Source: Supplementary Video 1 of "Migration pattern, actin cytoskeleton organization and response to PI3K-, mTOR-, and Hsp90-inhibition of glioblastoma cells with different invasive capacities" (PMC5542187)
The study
The authors film two human glioblastoma cell lines, DK-MG and SNB19, and test how inhibitors of PI3K/mTOR (PI-103) and of Hsp90 (NVP-AUY922, called AUY922) act on their migration, shape and actin cytoskeleton.

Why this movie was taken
It shows single live DK-MG cells (PTEN and p53 wild type), unstained, by phase contrast with a ×10 objective. Four panels: DMSO control (top left), PI-103 (top right), AUY922 (bottom left), both drugs (bottom right). Drugs (2 µM PI-103, 50 nM AUY922 in the methods) were added 3 h before recording. Images are 10 min apart over 18 h; the printed clock runs from 1 h to 19 h. Scale bar 20 µm. The red mark on each cell is an overlay, not a stain; its meaning is not stated for the movie, but it probably relates to cell tracking.

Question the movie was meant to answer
How do the shape and movement of individual DK-MG cells compare over time between control and each drug treatment?

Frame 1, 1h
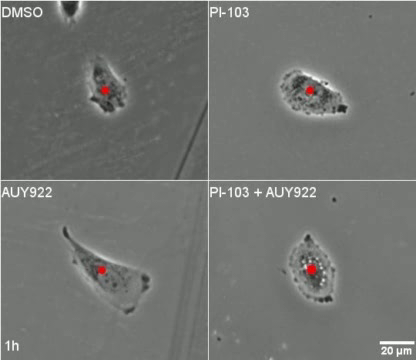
Single DK-MG glioblastoma cells crawl by coupling actin assembly at the leading edge to adhesion on the dish and myosin-driven retraction of the rear. In other migrating cells, PI3K lipid signals promote Rac-driven protrusion, mTOR supports growth and, through mTORC2, actin organization, and Hsp90 stabilizes client kinases such as Akt. PI-103 blocks PI3K and mTOR directly, whereas AUY922 should deplete clients over hours, so the movie asks which parts of the motility cycle survive each loss. DK-MG has wild-type PTEN, which normally restrains PI3K signalling.

The cells have already had about three hours of drug, so this is not an untreated baseline. All four are attached. The control is compact and wedge-shaped, with thick, phase-dark folds at its broad end that are probably ruffles. The PI-103 cell is oval and granular, with an uneven margin and one dense knob. The AUY922 cell is the most clearly polarized: a narrow tail opposes a broad, thin sheet with dense, ruffle-like edge thickenings, so three hours of Hsp90 inhibition has not abolished its polarity. The doubly treated cell has dense patches at both ends, hence no obvious front, and phase-bright vesicles, possibly vacuoles or lipid droplets, around its centre. With one cell per condition, these differences may be individual variation, and movement cannot yet be judged.

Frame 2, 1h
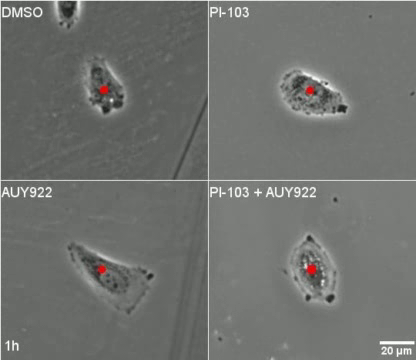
The AUY922 cell is pulling in its rear, the retraction half of the crawling cycle. Its narrow tail has shortened by roughly 10 µm into a blunter end, while the broad front has gained only a few micrometres at one corner. The cell body has barely shifted, so this is tail release without a matching advance. Probably the rear adhesions let go under actomyosin tension, which would mean contractility survives Hsp90 inhibition at this stage. The front's dense thickenings have thinned along most of the margin, as transient ruffles would.

The control and doubly treated cells also remodel in place: the control's folds condense into rounded knobs, and the combination cell's lower patch separates into two corner knobs while its bright vesicles rearrange. Peripheral remodelling therefore persists with both drugs. The PI-103 panel repeats its previous image in this step, so it says nothing about whether that cell's cortex is quiet or active.

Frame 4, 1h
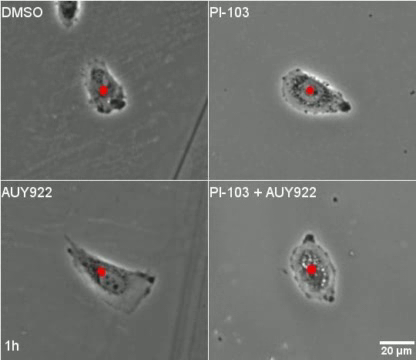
The AUY922 cell is reworking its rear rather than retracting it steadily. The blunt end has split into two prongs: a fine spike reaches about 7 µm beyond the previous end, back over ground the tail had given up, while the edge between the prongs has pulled in. That pattern suggests local adhesions holding against tension, with the spike either newly extended or refilling along a thin retraction fibre. So the earlier shortening was at least partly reversible. At the front, dense folds now concentrate at one corner while the other thins, with only a micrometre or two of advance.

The PI-103 cell has tapered toward its enlarged knob, which reaches about 2 µm further. It has also smoothed its margin and spread granules around a now distinct nuclear region, perhaps by flattening, though focus could contribute. Its cortex is therefore active despite PI3K/mTOR inhibition. With both drugs, the upper knob swells as one lower knob disappears, a redistribution of edge activity without displacement. The control's folds reshape in place. No cell body has clearly migrated yet.

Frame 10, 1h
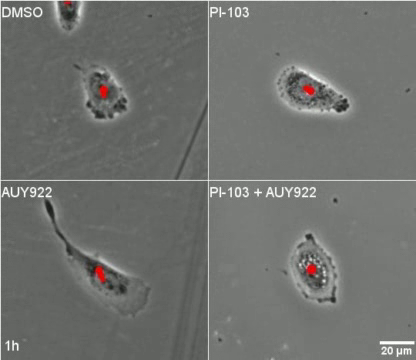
The AUY922 cell is reversing its polarity, protruding from the end I had called its rear. The fine spike holds still at first, then within one recording step, 10 minutes, becomes a stalk reaching 25 µm or more further over the dish, with a dense swelling that ends up spindle-shaped at its tip. The neighbouring prong stays a stub and draws in against the stalk's base. Such speed suggests actin-driven growth, perhaps along a retraction fibre too thin to see here. Meanwhile the broad sheet loses its dense corner folds, rounds off and draws back about 3 µm, and the cell centre shifts about 4 µm toward the stalk against marks on the dish. Hsp90 inhibition has not prevented large, fast protrusion.

The PI-103 cell's knob breaks into a cluster and moves out about 2 µm, and the cell centre follows it by about 3 µm. The control's folds fan out almost in place while a thin process appears opposite and the cell centre eases about 2 µm that way. With both drugs, edge knobs reshape but the body stays put. The overlay lengthens in the other three cells as a recent track: its tail lies over ground the cell has left.

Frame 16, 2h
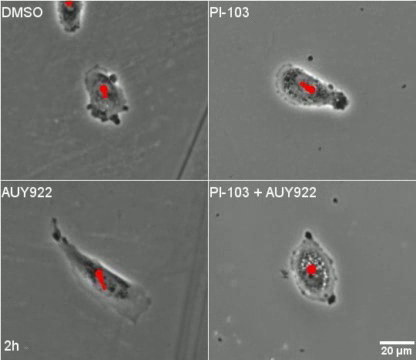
The AUY922 cell keeps moving its body toward the stalk even as the stalk itself is pulled in, which supports the polarity reversal I suggested. The swelling at the tip thins to a thread, dense material gathers in knots nearer the cell, and the tip draws back about 8 µm. Over the same half hour the cell centre advances another 3 µm or so toward it, while the broad sheet now trails and draws back slightly. Contractile pulling on a stalk still attached at its tip would explain both movements, although membrane tension alone might suffice for the stalk.

The PI-103 cell becomes more polarized, with its knobbed end in front. The knob compacts on a narrowing neck and gains about 2 µm, the cell centre follows by a similar amount, and the rounded end, smoother and thinner, acts as the rear. This slow creep persists despite PI3K/mTOR inhibition.

The control withdraws its thin process and forms a thin margin and a dense knob at that end, while its fold-bearing edge spreads about 2 µm the other way. With both drugs, edge activity condenses into knobs at two opposite poles, while the track stays a dot: remodelling without travel.

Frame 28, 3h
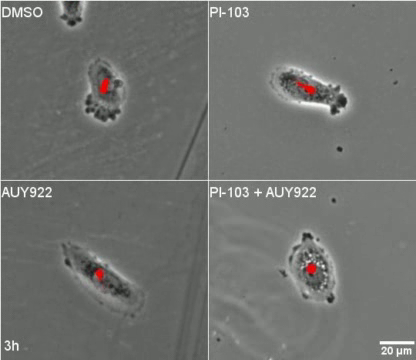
The AUY922 cell completes the stalk's retraction, but not smoothly. The tip first swells again into a dense rod, then the stalk abruptly collapses, leaving the cell end about 13 µm closer to the body; a small dense fragment sits briefly at the old tip and then disappears. Sudden loss of adhesion under stored tension would explain the snap, and the fragment may be torn-off membrane. The cell ends up shorter and smoother-edged, its broad sheet has drawn back slightly, and its centre now stays put. With the stalk gone the shift of the past hour stops, as expected if the stalk had been pulling the body.

The PI-103 cell crawls with its knob in front. The lobulating knob gains about 5 µm, the opposite rim draws in about 3 µm and the cell centre moves about 6 µm in the hour, so protrusion and rear release remain coupled with PI3K and mTOR inhibited.

The control starts to crawl too. Its bleb-like knobs turn over along a margin that advances about 5 µm while the thin end holds, so the cell elongates. A neighbouring untreated cell grows similar knobs, so drug is not needed to produce them. With both drugs, the polar knobs reshape around a stationary body.

The overlay shortens under AUY922 as the cell stops and swings round in the control as it changes direction, as a fading recent path would.

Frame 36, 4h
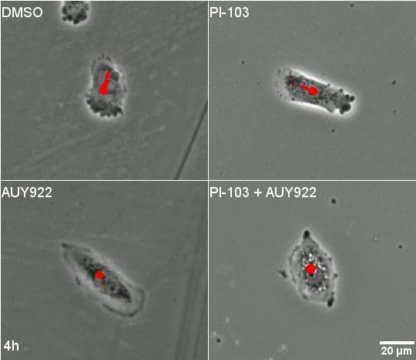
The PI-103 cell continues crawling toward its knobbed end. Over about 40 minutes the narrow neck broadens, and the dense knob breaks into smaller knobs and moves outward by about 4 µm while the opposite rim draws in by a similar amount. Protrusion and retraction can thus still be matched with PI3K and mTOR inhibited, whether actin or pressure-driven blebbing pushes the knobs.

The control is also crawling knobs first: its folded margin and its thin opposite end each move about 2 µm the same way, while the cell centre shifts forward about 5 µm. The overlay trails behind toward the thin end.

The AUY922 cell forms a thick, continuous edge around its broad sheet, probably a ruffle. A dense knob flares at its tail and vanishes, without net travel. With both drugs, the cell becomes more bipolar: its side folds fade and its opposing poles sharpen, perhaps balancing each other and keeping the body still.

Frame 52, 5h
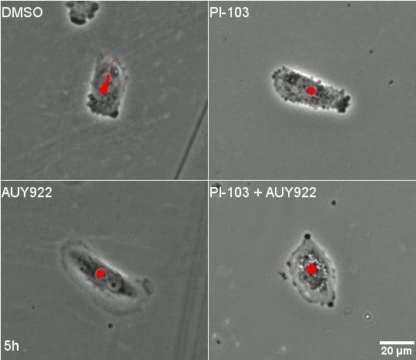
The control is crawling at a steady 6 µm per hour or so with its knobs in front. Over about 80 minutes its folded margin advances about 7 µm, the opposite end follows by a similar amount, and the front becomes narrower and more compact. Protrusion, traction and rear release are evidently well matched in this untreated cell.

The AUY922 cell turns its old tail into a second broad sheet, so its front-rear polarity weakens after hours of Hsp90 inhibition. Dense material gathers at the pointed tail early on; the tip then thins and fans out late, ending as a margin about 13 µm wide. The opposite sheet also gains roughly 4 µm at one corner, ending in a small fold. With thin lamella at both ends and little net travel, the cell is spreading rather than crawling. Actin assembly or relaxed rear tension could both explain this.

The PI-103 cell stalls. Its knobbed end broadens and flattens without gaining ground, while the opposite rim thickens, becomes beaded and pushes out about 2 µm, perhaps as a competing protrusion. Its overlay tail fades as the cell slows.

With both drugs, the polar knobs shrink into small, round beads around a stationary body.

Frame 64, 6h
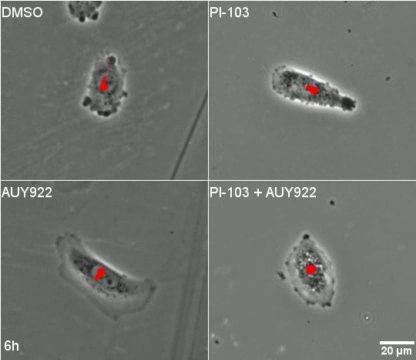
The AUY922 cell shifts sideways, but toward its concave edge. Its two end sheets now join through a continuous thin lamella along the opposite flank, and both ends extend roughly 5-6 µm over the dish; a dense patch flares at one end and vanishes. The nucleus-containing body lies close to the smooth concave edge and moves about 3 µm that way, leaving the overlay tail over the flank. So the lamella is not leading. The concave edge may be a contractile arc strung between two adherent ends, carried along as they spread, though neither adhesions nor actin can be seen here.

The PI-103 cell resumes crawling and regains its teardrop shape: its knobbed half tapers first, then the knob moves outward about 5 µm on a narrow neck. The opposite rim becomes thinner and less beaded and draws in about 3 µm.

The control's cluster breaks into separate knobs and a new one forms at the thin end, yet it still advances about 4 µm toward the main cluster. The knob at the thin end therefore does not mark a competing front. With both drugs, one polar knob shrinks late, yet the body does not move, so losing its opposing knob has not freed the cell.

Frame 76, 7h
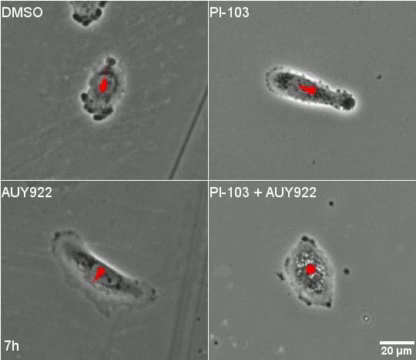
The AUY922 cell is losing the continuous flank lamella while its body keeps moving the other way. The flank edge first notches around mid-hour, then becomes ragged. It withdraws by several micrometres on one side, leaving a pointed remnant, probably still held by local adhesion. The concave edge straightens and the cell centre moves about 3 µm toward it, with the overlay trailing over the flank, so the lamella now behaves like a retracting rear. One end narrows to a few beads, while the other gains about 2-3 µm. Weaker actin assembly or adhesion could explain the lamella's loss.

The PI-103 cell stretches as it crawls: its knob repeatedly lobulates, rounds up and advances about 5 µm, while the opposite rim follows by only about 2 µm. Rear release lags behind protrusion, so the cell lengthens toward 60 µm.

The control's knobs merge and reform into thick lobes at the broad end as it advances a further 3 µm or so, more slowly than before. With both drugs, the upper polar knob broadens and lower edge patches reshape around a stationary body.

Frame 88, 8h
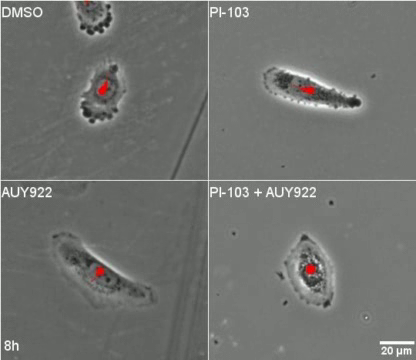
The control keeps crawling toward its knobbed end. That margin gains about 2-3 µm as its thick lobes repeatedly merge and split, while the opposite tip follows by about 4 µm, leaving fine projections that look like retraction fibres. The neighbour also moves about 8 µm with its knobs leading. Knobs therefore mark the advancing front in both untreated cells. Ruffling or pressure-driven blebbing could make them.

The AUY922 cell withdraws its pointed remnant by roughly 4 µm, and its flank becomes a smoother, continuous sheet again. The lamella I thought was being lost was partly remodelled instead. The body's drift toward the concave edge slows to less than 2 µm in the hour.

The PI-103 cell tapers into a slimmer, more pointed tip that advances about 5 µm while the far rim follows by less than 2 µm. It is still crawling, but elongating because its rear lags.

With both drugs, dense granular material gathers around the cell's centre, leaving a clearer rim held out at two poles, perhaps central contraction against peripheral adhesions.

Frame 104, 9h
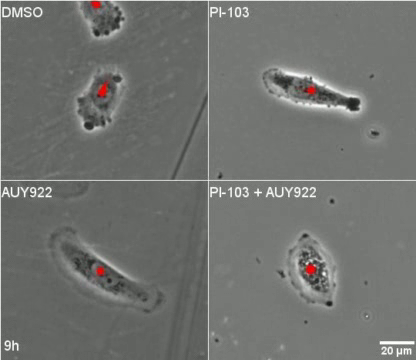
The control keeps crawling toward its knobbed end, and its front alternates between two forms. The separate knobs gradually merge until, late in the interval, they form one dense crescent that then splits again around a large round knob. The front gains roughly 4-6 µm and the opposite tip follows by a similar amount, though the cell centre moves only about 3 µm. Such fusion fits folding ruffles better than isolated blebs, though both may contribute.

The AUY922 cell has changed direction of spreading: its flank bulge smooths away while thin sheets extend about 3-4 µm at both ends. With both ends protruding and the concave edge now still, the body stops drifting, as balanced pulling would predict.

The PI-103 cell slows. It narrows its neck while its knob lobulates, nearly vanishes, then re-forms as a dense block within 10-20 minutes. Its tip gains only about 2 µm and the rim about 1 µm, and the overlay tail shrinks because little new ground is covered.

With both drugs, the bright vesicles become more discrete, perhaps swelling vacuoles, around a stationary body.

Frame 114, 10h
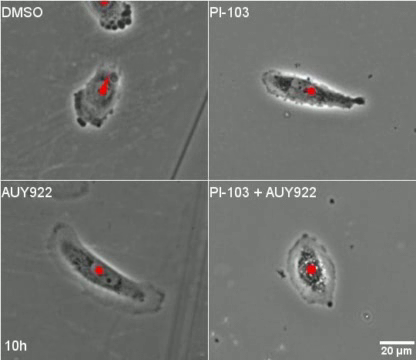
The control keeps crawling, at about 6 µm per hour, while its front is rebuilt. The knobs merge into a crescent, shrink to one large lobe, re-form a crescent and end as a thick band along one flank, with material also at the leading edge. The cell centre advances about 5 µm in 50 minutes, mostly along the old direction with a small lean toward the banded flank, so protrusion may be starting to turn it. The dense knob at its rear corner flattens mid-interval into a ring-like body within the cell outline, perhaps a collapsed bleb or a ruffle closing into a vesicle. The neighbour shifts about 3 µm, mostly sideways, with a row of round knobs leading.

The PI-103 cell's dense knob shrinks to a slender tip reaching about 3 µm further, while the far rim hardly moves.

The AUY922 cell still competes with itself: one end narrows and extends 2-3 µm, the other fans wider, and the body hardly shifts.

With both drugs, the upper polar knob fades without freeing the cell. The bright vesicles become smaller and more scattered, which weakens my swelling-vacuole idea.

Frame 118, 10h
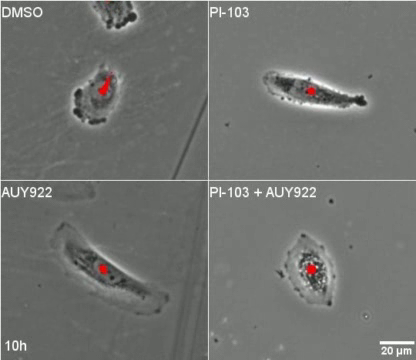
The control carries on crawling while it reorganizes its front. The thick flank band first condenses into a knob cluster at the front corner; the material then separates again into knobs on the flank and a short bar along the leading edge. The cell moves about 2 µm in these 20 minutes, now obliquely between its old direction and the knobbed flank, so edge turnover and travel go together. The neighbour's row of knobs coalesces around one large knob, so this turnover is shared by untreated cells.

The PI-103 cell rebuilds its knob: the slender tip forks, then swells into a lobed mass about 2 µm further out, while the opposite rim holds.

Under AUY922, an apparent 2-3 µm shift belongs to the displayed field, since marks on the dish move with the cell. The cell narrows one end to a point as its granular body slims against the concave edge, leaving a wider clear lamella, perhaps by central contraction.

With both drugs, the upper polar knob flares and shrinks within about 20 minutes. Small beads appear along both sides and one flank widens 2-3 µm, so edge activity is less confined to the poles, yet the body stays put.

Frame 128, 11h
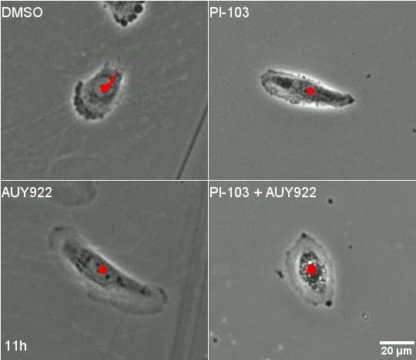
The PI-103 cell releases its knobbed end, which has led its movement until now. The dense knob first shrinks to a slender tip, which then pulls back about 6 µm within roughly 20 minutes. A knob briefly returns before the end settles as a short taper. The opposite rim thickens and becomes beaded but gains at most 1 µm, so this is retraction of the front without matching advance elsewhere, and the body stays where it is. Probably adhesions let go under actomyosin tension.

The control is turning as it crawls. Its knobs fuse into two large masses, round up, break into smaller lobes and finally form a crescent along the flank. The cell centre moves about 4 µm in 50 minutes, now about equally toward the flank and along its earlier direction, and the overlay, trailing behind, bends accordingly.

The AUY922 cell notches its flank lamella late on, leaving broader sheets at its two ends and a stationary body.

With both drugs, the side beads fade and the lower polar knob enlarges, so the wider edge activity I noted was transient.

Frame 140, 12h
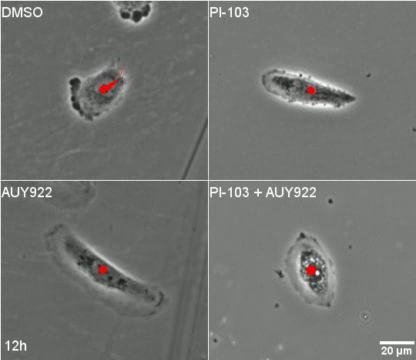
The control is completing its turn without stopping, with the flank now acting as the front. Its dense crescent splits into large knobs, fuses into one thick band late in the hour and breaks up again into a row that projects at one corner. The cell moves about 6 µm toward this margin in the hour, and front and rear advance together by some 4-6 µm, so this rapid edge turnover accompanies useful traction rather than preventing it.

The AUY922 cell refills its flank notch, leaving a continuous lamella. One end narrows to a point mid-hour, then fans out about 3 µm further, while the body stays put.

The PI-103 cell swells a new knob that pushes out 2-3 µm, then loses it within about 10 minutes, ending tapered almost where it began. Last hour's release therefore did not start sustained retraction, but neither has crawling resumed.

With both drugs, the lower polar knob shrinks as the upper one becomes a jagged cluster. One bright vesicle stands out by mid-hour and persists, perhaps through vesicle fusion or swelling, which partly revives the vacuole idea I had weakened.

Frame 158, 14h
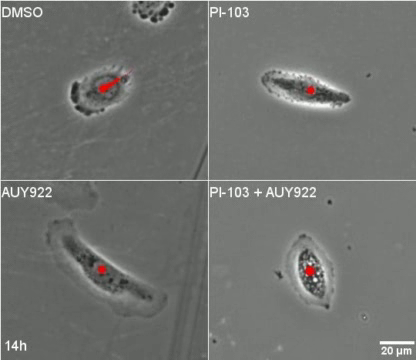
The control is crawling steadily with its knobbed margin in front, now at about 8 µm per hour. Its knobs spread into a row around the front, then fuse into two thick bands as fine, fibre-like projections trail from the rear. Against marks on the dish the cell moves about 12 µm in an hour and a half, with front and rear both advancing, although it stays centred because the view follows each cell. Front turnover can evidently accompany productive adhesion and traction.

The treated cells barely move against dish marks. The AUY922 cell loses the dense fold at one end, probably as a ruffle flattens, and both ends carry broad, thin sheets, one about 3-4 µm longer: spreading still competes with itself. The PI-103 cell's pointed tip blunts and withdraws about 2-3 µm while the opposite rim holds.

With both drugs, several bright vesicles now stand out in a compact granular body, strengthening the vacuole idea, though lipid droplets remain possible. The upper polar knob shrinks and the lower one darkens without movement.

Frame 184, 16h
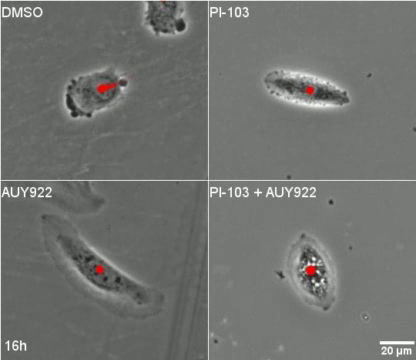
The control keeps crawling with its knobbed margin in front, but more slowly. The cell gains roughly 11 µm against dish marks in a little over two hours, about 5 µm per hour, and the shorter overlay tail agrees. Its knobs repeatedly split, cluster and fuse, ending as one thick crescent. A round body at the rear corner swells early on and then persists while the front turns over, so it is probably membrane left bulging at the retracting tail rather than a competing front.

The AUY922 cell narrows one fanned end to a small-tipped point 2-3 µm further out, while its outer flank smooths into one continuous lamella. Actin may again be redistributing along the flank, but the body shifts little.

The PI-103 cell flares a knob briefly, then draws in its opposite rim about 2 µm and becomes a more symmetrical spindle, with less sign of a front.

With both drugs, the compact granular body loosens and its bright vesicles enlarge and cluster. A fixed speck on the dish stays equally sharp, so a gross focus change is unlikely. The cell remains nearly stationary.

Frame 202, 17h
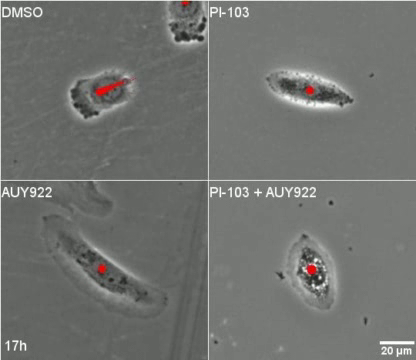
The control speeds up with its knobbed margin in front, and now remodels the bulge at its tail. The round rear body pales into a ring at the cell margin and stays there, so it turns over more slowly than the front; it may be a collapsed bleb or a closed vesicle. Meanwhile the front crescent breaks into beads, swells into large lobes and gathers into a dense cluster. In an hour and a half both ends gain about 10 µm against dish marks, and the cell centre nearer 14 µm, with the overlay trailing behind. The untreated neighbour also travels about 10 µm.

The AUY922 cell broadens its pointed end and keeps its continuous flank lamella, still without clear body travel. The PI-103 cell tapers at both ends and regains small knobs at one tip late, gaining only 1-2 µm: edge activity without a committed front.

With both drugs, the lower polar knob darkens mid-interval, then fades without movement. The bright vesicles rearrange, but together they occupy about the same area as before.

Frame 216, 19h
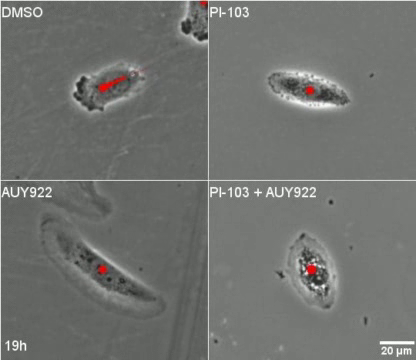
The control is still crawling toward its knobbed margin at close to 9 µm per hour. Against dish marks its front gains about 9 µm and its tail follows by about 6 µm, so protrusion and rear release stay coupled, with some lengthening, while the knobs bead, fuse and break up again. The ring at the rear persists and may be an internal vesicle. The neighbour moves about 6 µm or more, also knobs first.

The AUY922 cell rounds its pointed end and becomes a smooth crescent. Late on, its granular body presses toward the concave edge behind a wide lamella: a sideways-polarized shape that still hardly moves, perhaps because traction or adhesion release is missing. The PI-103 cell briefly regrows its knob, then draws that tip in 1-2 µm.

With both drugs, one pole and its nearby edge gain a dense patch, and the bright vesicles remain conspicuous around a stationary body. Drugged edges thus remain active while travel has stopped or nearly so, though each condition rests on one cell.

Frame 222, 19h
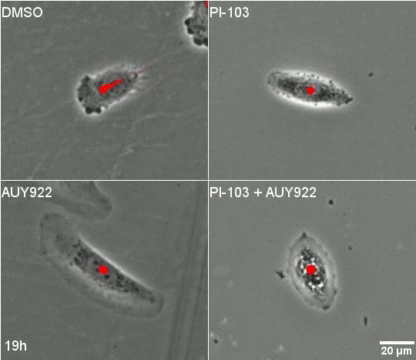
The control keeps crawling while it turns over its leading edge. Its dense cluster splits into patches at the two front corners, rejoins as a crescent, then pales, leaving two round knobs at one corner. The cell still gains about 3 µm in these 30 minutes, a somewhat slower pace than in the last hour. The tail ring and fine rear fibres persist, so rear remodelling is slower than front turnover.

The AUY922 cell draws its granular body away from one end, leaving a wider clear sheet there. A small fold flares at the other end and smooths out, without body travel. Central contraction or cytoplasmic redistribution could explain this.

The PI-103 cell forms a knob, loses it, then regrows a dense tip that gains only about 2 µm.

With both drugs, the upper pole sharpens around a stationary body. The bright vesicles keep rearranging but cover about the same area as in recent hours, so they are neither disappearing nor still building up.

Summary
DK-MG cells crawl when protrusion, adhesion and rear release work together. The view follows each cell, so travel shows only against dish marks; the overlay is a fading recent track lying behind each cell. After about an hour of remodelling in place, the control crawled toward its knobs for the rest of the movie, at roughly 2-9 µm per hour, turning at 10-12 h and ending about 88 µm from its start.

The PI-103 cell also crawled knob first, about 27 µm by 10 h with a stall at 4-5 h. It stretched to about 60 µm, released its knobbed front near 11 h, then stayed put as a spindle of about 50 µm.

The AUY922 cell moved about 9 µm toward a fast, short-lived stalk, then about 8 µm toward its concave edge at 5-8 h, and only about 5 µm in the last 10 h while spreading to roughly 90 µm. The doubly treated cell never moved more than 2-3 µm. Edge activity therefore outlasted net travel; adhesion turnover or stable polarity may have failed, but neither was measured.

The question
The movie answers partly. The control stayed compact, with a thick, knobbed front, and was the only featured cell to crawl throughout. The PI-103 cell was slender and crawled at about 3 µm per hour before stopping (1-10 h, then still). The AUY922 cell became large, smooth and thin-edged, with brief early shifts. The doubly treated cell kept its oval outline and place, gaining a clearer rim. So these three treated cells all travelled less than the control, in different ways. In another glioblastoma line, SNB19, PI-103 cut active AKT by 3 h but it recovered by 24 h, whereas AUY922 left it unchanged at 3 h and lowered it by 24 h (PMC5122382); neither was measured here, and AKT recovery would not by itself explain the PI-103 cell's late stop. One featured cell per condition and prior drug exposure prevent conclusions about each drug's general effect, or about synergy.

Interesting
1. Dense knobs lead both untreated cells, and the PI-103 cell while it moves (1-10 h). In the controls they repeatedly fuse into crescents. They could be folding ruffles, blebs or a mixture. The association with fronts is secure in these cells; the mechanism is not. Live actin and membrane markers, with Arp2/3 or myosin inhibition, would separate these.

2. The AUY922 cell keeps enlarging while losing its knobs, after 9 h mainly at the end facing its neighbour, which also has a smooth, thin margin (12-19 h). Hsp90 inhibition might favour spreading over edge folding, or weaken contractility. The shape change is clear in one cell; its cause is a guess. Measure spread area in many cells, with traction force microscopy and paxillin imaging; washout would test reversibility.

3. Phase-bright vesicles are most conspicuous in the doubly treated cell. Already present at 1 h, they fluctuate, and their bright area roughly triples by 16 h and then levels off, while a fixed dish speck stays equally sharp. They could be vacuoles, lysosomes or lipid droplets; a drug effect is uncertain because there is no pre-drug view. Lysosome, lipid and autophagy markers, filmed from before treatment, would test this.

